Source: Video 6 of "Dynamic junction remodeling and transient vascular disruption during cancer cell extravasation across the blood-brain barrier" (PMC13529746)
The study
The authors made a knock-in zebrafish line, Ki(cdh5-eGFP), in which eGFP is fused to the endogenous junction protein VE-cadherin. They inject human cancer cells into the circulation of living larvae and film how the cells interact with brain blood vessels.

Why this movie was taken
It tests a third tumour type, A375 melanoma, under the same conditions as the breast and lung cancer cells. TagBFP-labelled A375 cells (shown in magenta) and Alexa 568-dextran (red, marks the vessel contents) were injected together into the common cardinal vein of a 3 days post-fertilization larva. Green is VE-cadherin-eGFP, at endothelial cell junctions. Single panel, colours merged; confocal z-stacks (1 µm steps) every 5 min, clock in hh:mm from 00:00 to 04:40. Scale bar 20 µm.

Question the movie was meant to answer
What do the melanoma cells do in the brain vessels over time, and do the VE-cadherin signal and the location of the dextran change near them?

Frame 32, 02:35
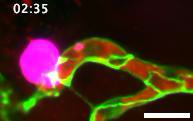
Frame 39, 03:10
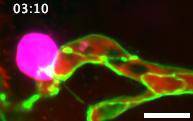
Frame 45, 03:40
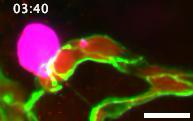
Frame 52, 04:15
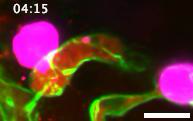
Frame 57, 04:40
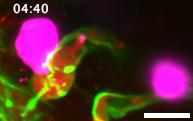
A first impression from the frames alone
The emptied endothelial pouch may reinflate as a lumen, in pulses, against a collapsed outlet. Seen: the pocket swells around 02:55-03:00, shrinks by 03:20-03:25, then grows steadily from 03:40 to about 16 µm with a sharp boundary and VE-cadherin-bearing edges. The vessel beyond stays a thick VE-cadherin strand that runs into it. By 04:40 its outer border looks continuous with the crest. Inference: plasma pressure from the crest may be ballooning a blind-ended remnant, which would be lumen repair after tumour exit. Swelling and shrinking fit a pressure-fed space better than a static leak.

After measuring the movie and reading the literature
Dextran pocket refills where a melanoma cell exited
In one filmed event, after a melanoma cell left a zebrafish brain vessel, the space beneath it filled with tracer, shrank and then grew to a rimmed pocket about 18 µm wide, which looks like the vessel channel reopening, but whether it is fully walled or driven by blood pressure was not tested.

A melanoma cell that has left a larval brain vessel sits on the vessel's bend. Beneath it, between the filled crest and a thick VE-cadherin cord, a dextran pocket changes size. That observation is real, in one event. The red area jumps from 13 to 47 µm² at 02:55, declines to 17 µm² by 03:25, then grows to about 120 µm², 18-19 µm wide, by 04:40; the order holds at four thresholds. Drift is not the cause: the lower edge moves down while the neighbouring vessel moves up. Junction patches cross the pocket, a thin green rim bounds it, and in the last two frames the rim looks continuous with the crest wall.

'Pulses' is too strong. There is one fill, one shrinkage and one growth, and growth is stepped. Frames 36, 51 and 56 also change elsewhere in the field, and the right side loses focus late. Pocket and lower vessel keep their sharpness, so refocusing may exaggerate the steps but poorly explains the outward-moving edge. Dextran was also under the cell from frame 15, well before the reader's start.

The mechanism is untested. No membrane marker, 3D stack or second tracer exists, so a complete wall, an opening to the crest and a collapsed outlet are all inferred. The only pressure test possible went against the idea: pocket area does not follow crest brightness from frame to frame (rho -0.03), is negatively related overall (rho -0.57), and the pocket ends brighter than the crest supposed to feed it, though focus change confounds this. Re-lumenisation of the vacated segment remains the best reading, at about 60%; pressure feeding against a closed outlet, about 20%. A held tissue pool or a focal effect are the main rivals.

It does not repeat: 0 of 2 other extravasation events show such a pocket. In the lung-cancer movie a junction ring forms but the tracer has faded. In the breast-cancer movie a later tumour cell passes through, without a pocket.

The paper reports the general outcome, patchy-to-ring VE-cadherin and 'vascular repair' for A375, but its text neither describes nor measures refilling. Fig. 3F itself could not be opened. In pruning zebrafish vessels a luminal compartment is already known to deflate and inflate again (PMC4401649). What is left as new is the setting, tumour exit, in a single event.

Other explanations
(1) Focal-volume or tilt change reveals an existing compartment: about 15% as main cause. For: right side loses sharpness (0.18 to 0.07), left background vessel brightens from about frame 43, largest step falls on globally changed frame 51. Against: sharpness in the pocket (0.13-0.15) and lower vessel (0.12-0.17) has no trend; the edge moves outward against drift. It may enlarge the steps. (2) The tumour cell uncovers the pocket: about 5%. For: its lower border rises from y=84 (frame 34) to 74 (frame 57). Against: about half of that rise is shared drift, and the pocket also extends down and right, away from the cell. (3) Static leak or perivascular dextran pool held by matrix or tissue: about 15%. For: rupture occurred here; no membrane marker; pocket brightness not tied to the crest. Against: VE-cadherin patches and rim, bounded edge. (4) Dextran-loaded phagocyte or endothelial vacuole: about 5%; red particles move near the cord at frames 36-39, but VE-cadherin rims the pocket. The first fill and shrink alone may be chance variation in plasma filling: the crest has dark gaps at frames 36-40 and the right vessel's filled area also jumps at frame 36 (1337 to 1915 px).

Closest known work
PMC4401649 (opened, passages) is nearest: in pruning zebrafish subintestinal vessels a 'luminal compartment deflates and inflates again'; lumens collapse and reform in rapid succession, and continuous blood pressure is needed to stabilise them. Same: a luminal compartment that shrinks and refills. Different: development, unicellular tubes, membrane marker, no tumour cell or rupture. Left as new: only the setting, a segment vacated by an extravasated tumour cell, in one event. PMC13529746 (source, opened): vascular repair after exit in this experiment; refilling not described. PMC3419171 (opened, passages): zebrafish midbrain vessels collapse as flow falls; the passages read show no refilling after injury. Not opened, seen as search results: PMC8222393 and PMC7671188 (flow-driven endothelial remodelling, recanalisation by engulfing emboli), PMC11564304 and PMC11550478 (junctional patches and lumen opening in development).

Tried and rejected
First ROI segmentation included tumour-edge and crest pixels and is not used for areas. Widest row was unstable at frames 39-47, cut by a fixed row, and is cited only late. Right-edge width is noisy (3-12 px) and rises late, because rim and belt cross the profile; it is not evidence for a sharp wall. Lateral drift and threshold were tested and do not explain the growth. Crest-pocket coupling as a pressure test failed. Video5 segment area is not a usable replicate. Whether the upstream right vessel pinches at frames 43-50 or leaves the stack could not be decided.

